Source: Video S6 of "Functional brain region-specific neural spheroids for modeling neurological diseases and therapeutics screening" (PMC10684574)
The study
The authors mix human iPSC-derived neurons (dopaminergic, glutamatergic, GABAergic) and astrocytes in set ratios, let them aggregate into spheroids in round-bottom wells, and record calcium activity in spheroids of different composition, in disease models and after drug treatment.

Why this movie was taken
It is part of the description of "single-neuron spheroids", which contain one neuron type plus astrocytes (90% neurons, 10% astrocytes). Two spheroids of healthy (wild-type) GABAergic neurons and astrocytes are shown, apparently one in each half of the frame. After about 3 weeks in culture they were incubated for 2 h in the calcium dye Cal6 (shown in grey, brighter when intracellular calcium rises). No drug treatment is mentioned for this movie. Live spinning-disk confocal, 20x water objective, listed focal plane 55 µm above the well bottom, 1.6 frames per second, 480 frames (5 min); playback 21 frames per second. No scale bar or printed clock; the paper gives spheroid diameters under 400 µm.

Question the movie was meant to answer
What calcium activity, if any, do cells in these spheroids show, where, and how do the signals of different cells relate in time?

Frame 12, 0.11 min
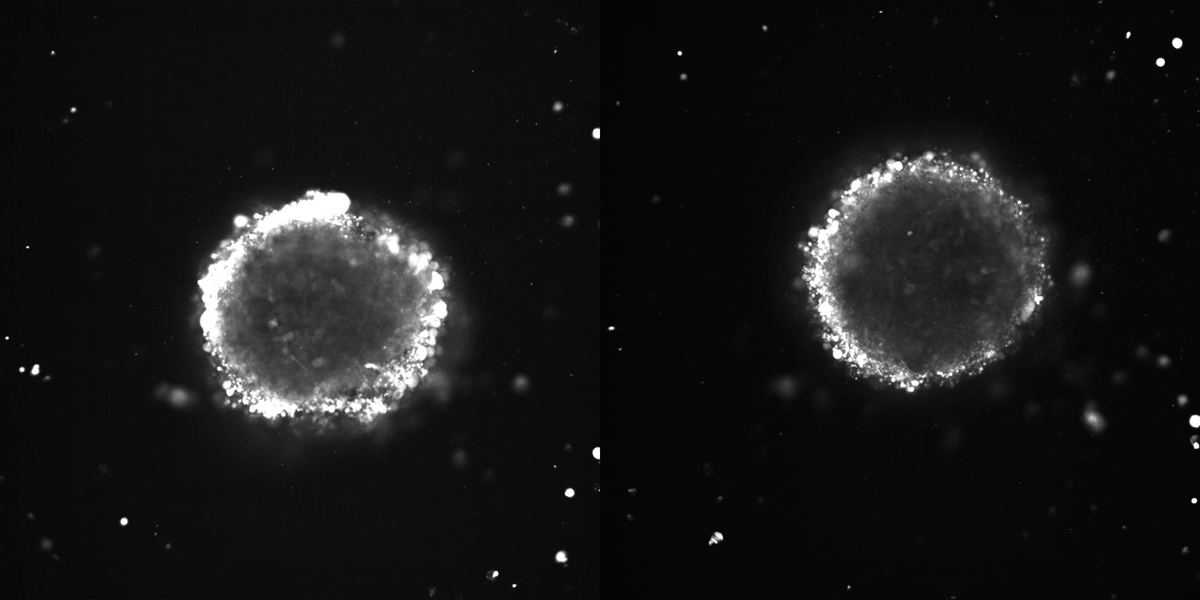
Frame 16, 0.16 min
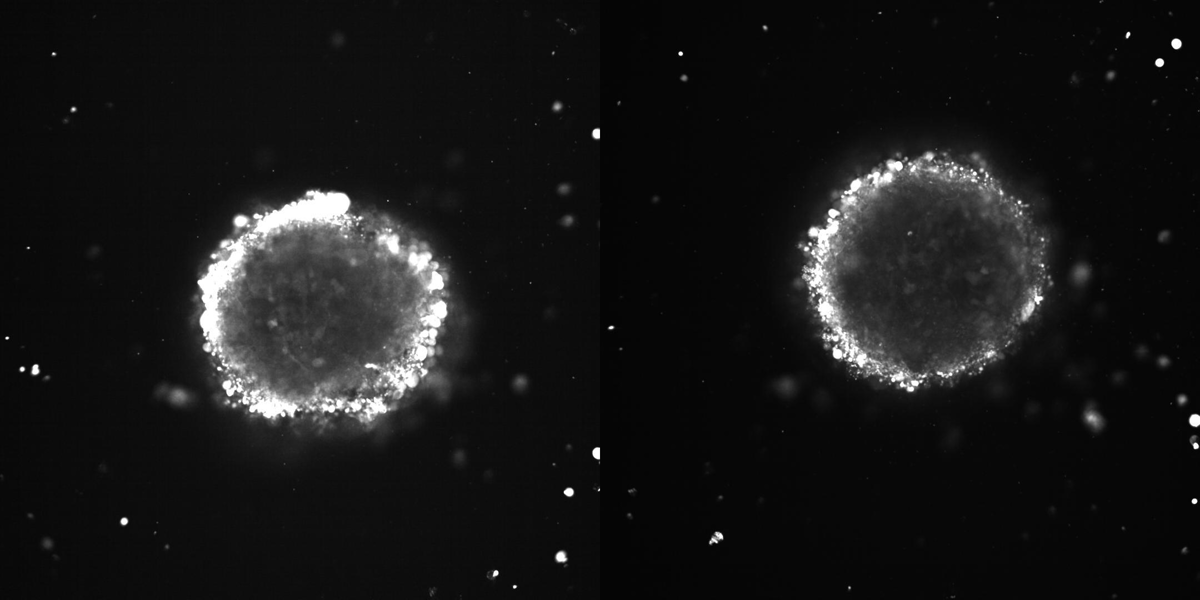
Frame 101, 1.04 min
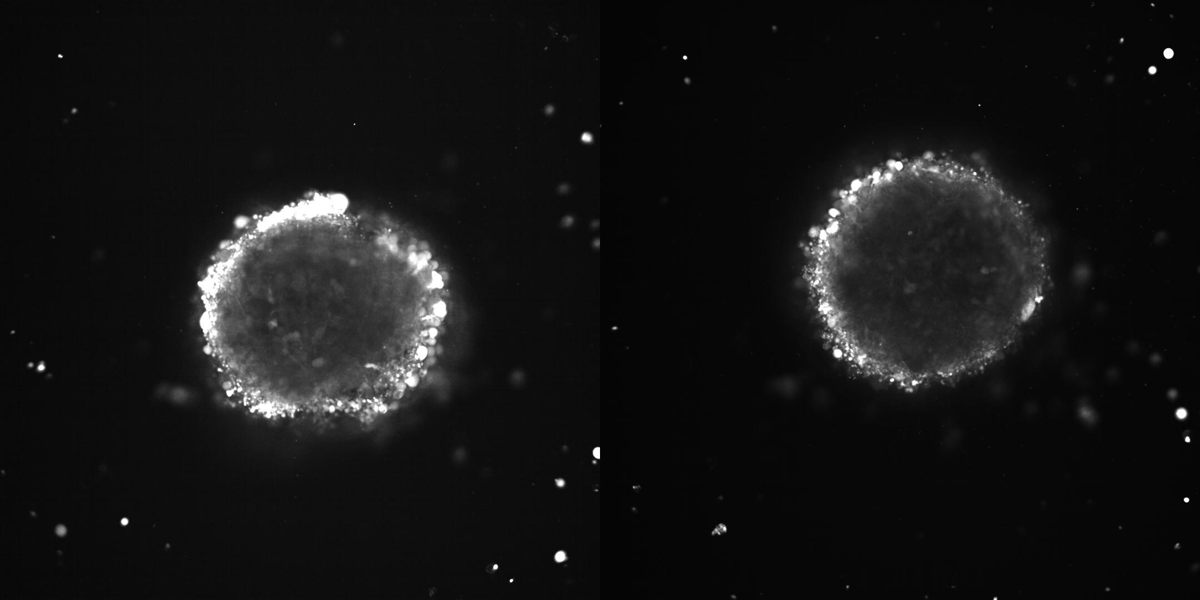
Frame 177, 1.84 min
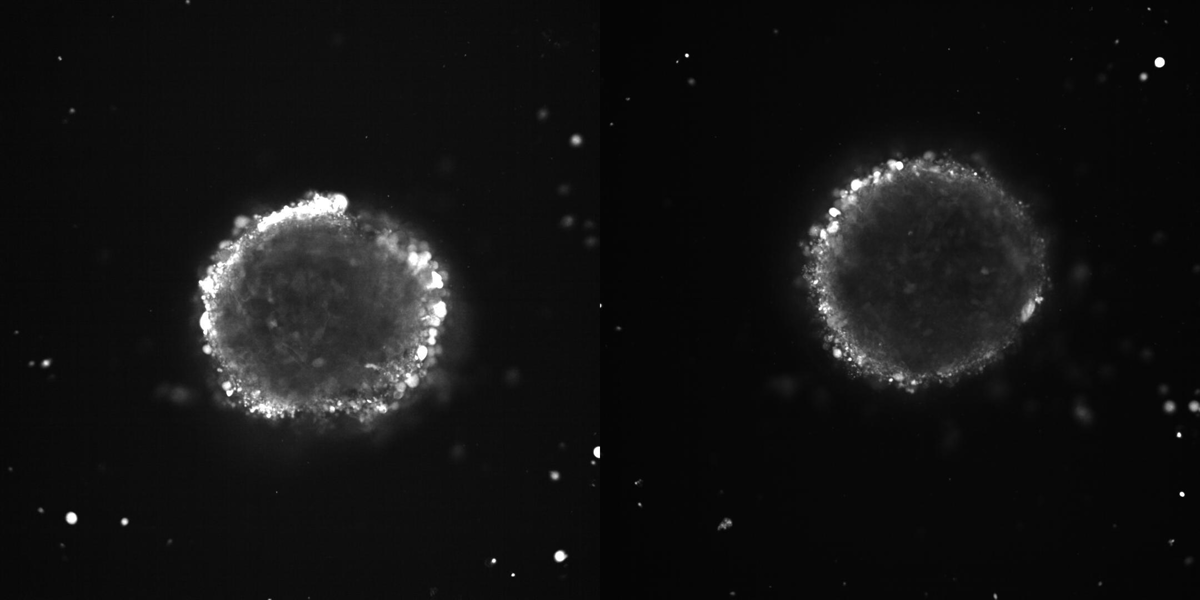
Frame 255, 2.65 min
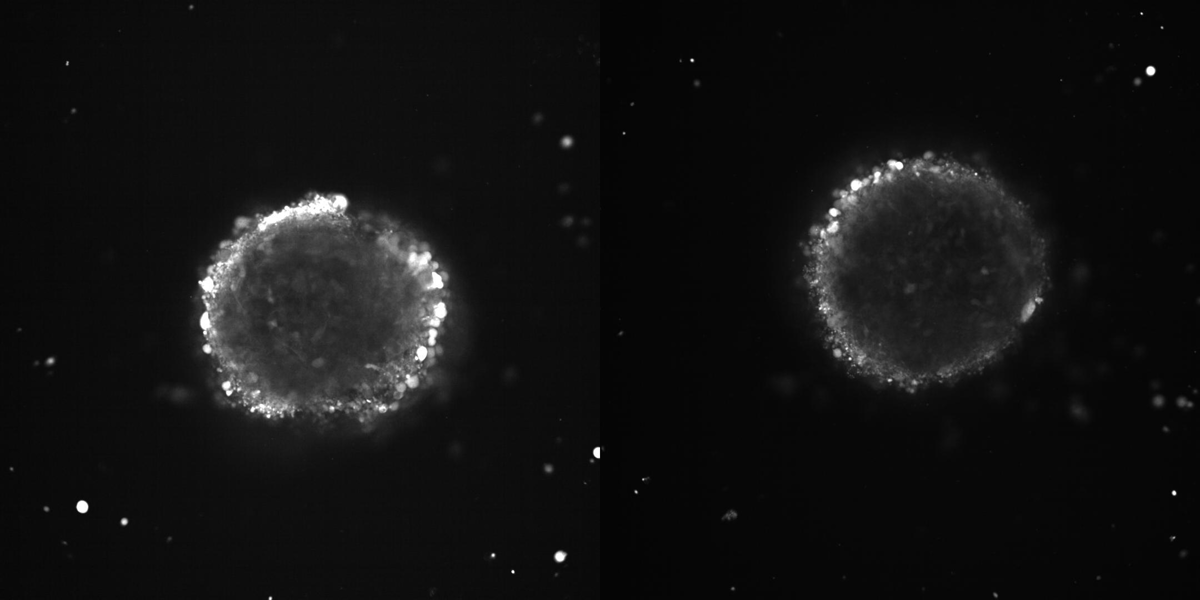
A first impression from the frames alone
A core neuron appears to lose entrainment: nearly locked to the population at first, then phase-advancing, accelerating and firing irregularly from about 1.7 min. The event times in the notes form a sequence. From 0.52 to 1.64 min the cell fires about every 8-11 s, close to one event per shared rise. Relative to the shared onsets at 1.15, 1.32, 1.50 and 1.66 min it goes from about 2 s late to about 1 s early, then adds an extra event at 1.71 min. After that its intervals range from about 3 to 17 s. Its rate climbs from about 5 per min in the first minute to about 10 per min in the last 0.7 min (7 cell events against 5 shared rises), while the population gap only shortens from about 9 s to 8 s. Inference: an intrinsically active cell may be escaping a weak common drive because its own excitability rises or its coupling falls. Phase advance followed by slips would suit a weakly entrained oscillator better than a cell fired passively by network input. Five minutes and one cell make this provisional.

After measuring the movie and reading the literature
One neuron drifts off its neighbours' rhythm
In one ball of lab-grown inhibitory neurons, one of 13 regularly flashing cells first fires in step with a faint shared rhythm of about ten seconds, then fires more often and loosens its timing over five minutes; why it does so was not tested.

The weakest point first: this is one cell of 13 that fire often enough to test in its spheroid. Its loss of locking has p=0.003 alone, about 0.04 after correction for 13 cells and 0.08 for the 27 in both spheroids. Blockers, markers and light dose, needed for any cause, cannot be tested from the movie.

The left spheroid has a faint rhythm, 33 waves in five minutes, shared by neuropil and many cells, absent from the background and only weakly related to the other spheroid. It is therefore not lamp flicker. The paper calls GABA spheroids non-synchronous, yet its Supplementary Fig. 5a mean trace shows a small ripple.

One small core cell gives large, clean transients and the reader's event list is accurate. After a missed wave it fires once per wave, 0.6-1.9 s after onset, then 1.2 s before it at 1.47 and 1.63 min, then adds an event at 1.70 min. Of 38 detected events, 37 have the cell's own footprint. Locking falls from about 0.80 to 0.53 to 0.26 by thirds under ten reference variants. A change-point test gives p=0.022; fixed splits give two-sided p=0.05-0.15.

Two parts need trimming. Intervals do shorten (p=0.003), but the waves speed up too, so events per wave go from 0.9 to 1.3 to 1.2. And the cell does not fully escape: over the last 200 s its timing is still non-random (p=0.0125).

The change is not spheroid-wide: mean correlation of 48 regions, the target included, stays at 0.58-0.60, with the target second in size of fall, and other cells drift both ways. In the right spheroid 10 of 14 weaken, 5 with more events, though none of those five is significant singly. S5 and S8 show no general trend.

Simulated oscillators driven by the measured waves give the joint change in 0.3% of stationary runs, 8.8% with rising intrinsic rate and 4.2% with falling coupling; uncoupled ones seldom match overall locking. I favour a weakly driven, intrinsically active cell whose rate rises, at 0.4. Persistent unsynchronised firing in the paper's 2D GABA cultures fits intrinsic activity. Phase slips in weakly coupled neurons are known in models, so this is a plausible new example of known behaviour, not a new phenomenon. The source paper has no time-resolved phase analysis.

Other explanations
1. Stationary noisy weak coupling, early lock by chance and this cell noticed among many. For: corrected p 0.04-0.08, two-sided split p 0.05-0.15, other cells drift both ways. Against: p=0.003 alone, max-statistic p=0.022, interval trend p=0.003, 0.3% in simulation. About 0.3.
2. Coupling or drive to this cell falls. For: reproduces the locking loss. Against: population amplitude steady (0.147-0.173), mean correlation of 48 ROIs flat, rarely gives the rate rise (2%). About 0.15.
3. No coupling ever; an accelerating free oscillator. For: gives the joint change in 14% of its few matched runs. Against: only 51 of 12,000 match; locking in the last 200 s beats shift surrogates (p=0.0125). About 0.1.
4. Light or dye raises excitability (a possible cause within the best explanation). For: continuous 488 nm; shared waves also speed up. Against: left-spheroid cells with more vs fewer events in the second half are 6 and 6, right 7 and 7. Cannot tell.
5. Artefact of detection, neighbour spill or reference. Against: footprints and ten reference variants. Under 0.05.

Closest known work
Nearest: PMC4559804 (opened), a model of weakly coupled noisy neuronal oscillators with epochs of locking broken by one-cycle phase slips depending on frequency mismatch. Same kind of dynamics; differs in being two mutually coupled model neurons. Left as new: one living example in a human GABA spheroid, with the loosening accompanied by a rate rise.
PMC7326000 (opened): pacemaking striatal GABA interneurons entrained by imposed currents; same concept, but imposed drive, patch clamp, 1-25 Hz.
PMC8395001 (opened): commercial iCell neurons, 85-90% GABAergic and 10-15% glutamatergic, spontaneously firing, with functional glutamate and GABA-A receptors; could explain intrinsic firing plus a weak shared drive; no population phase, and the product lot may differ.
PMC10684574 (source, opened): same movie, low average correlation, no timing over time.
PMC4990420 (abstract only): heterogeneous pacemaker cells in embryonic respiratory network.

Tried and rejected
Neighbour contamination; lamp or display flicker; choice of population reference; spheroid-wide loss of coupling in the left spheroid; regular-then-irregular firing as a separate claim (p=0.68); late 2:1 or 3:2 locking (second-harmonic R=0.43, 15 events, too few). The first event detector gave one doubled event at 2.79 min and was replaced; a coarse simulation grid was replaced by a larger one.

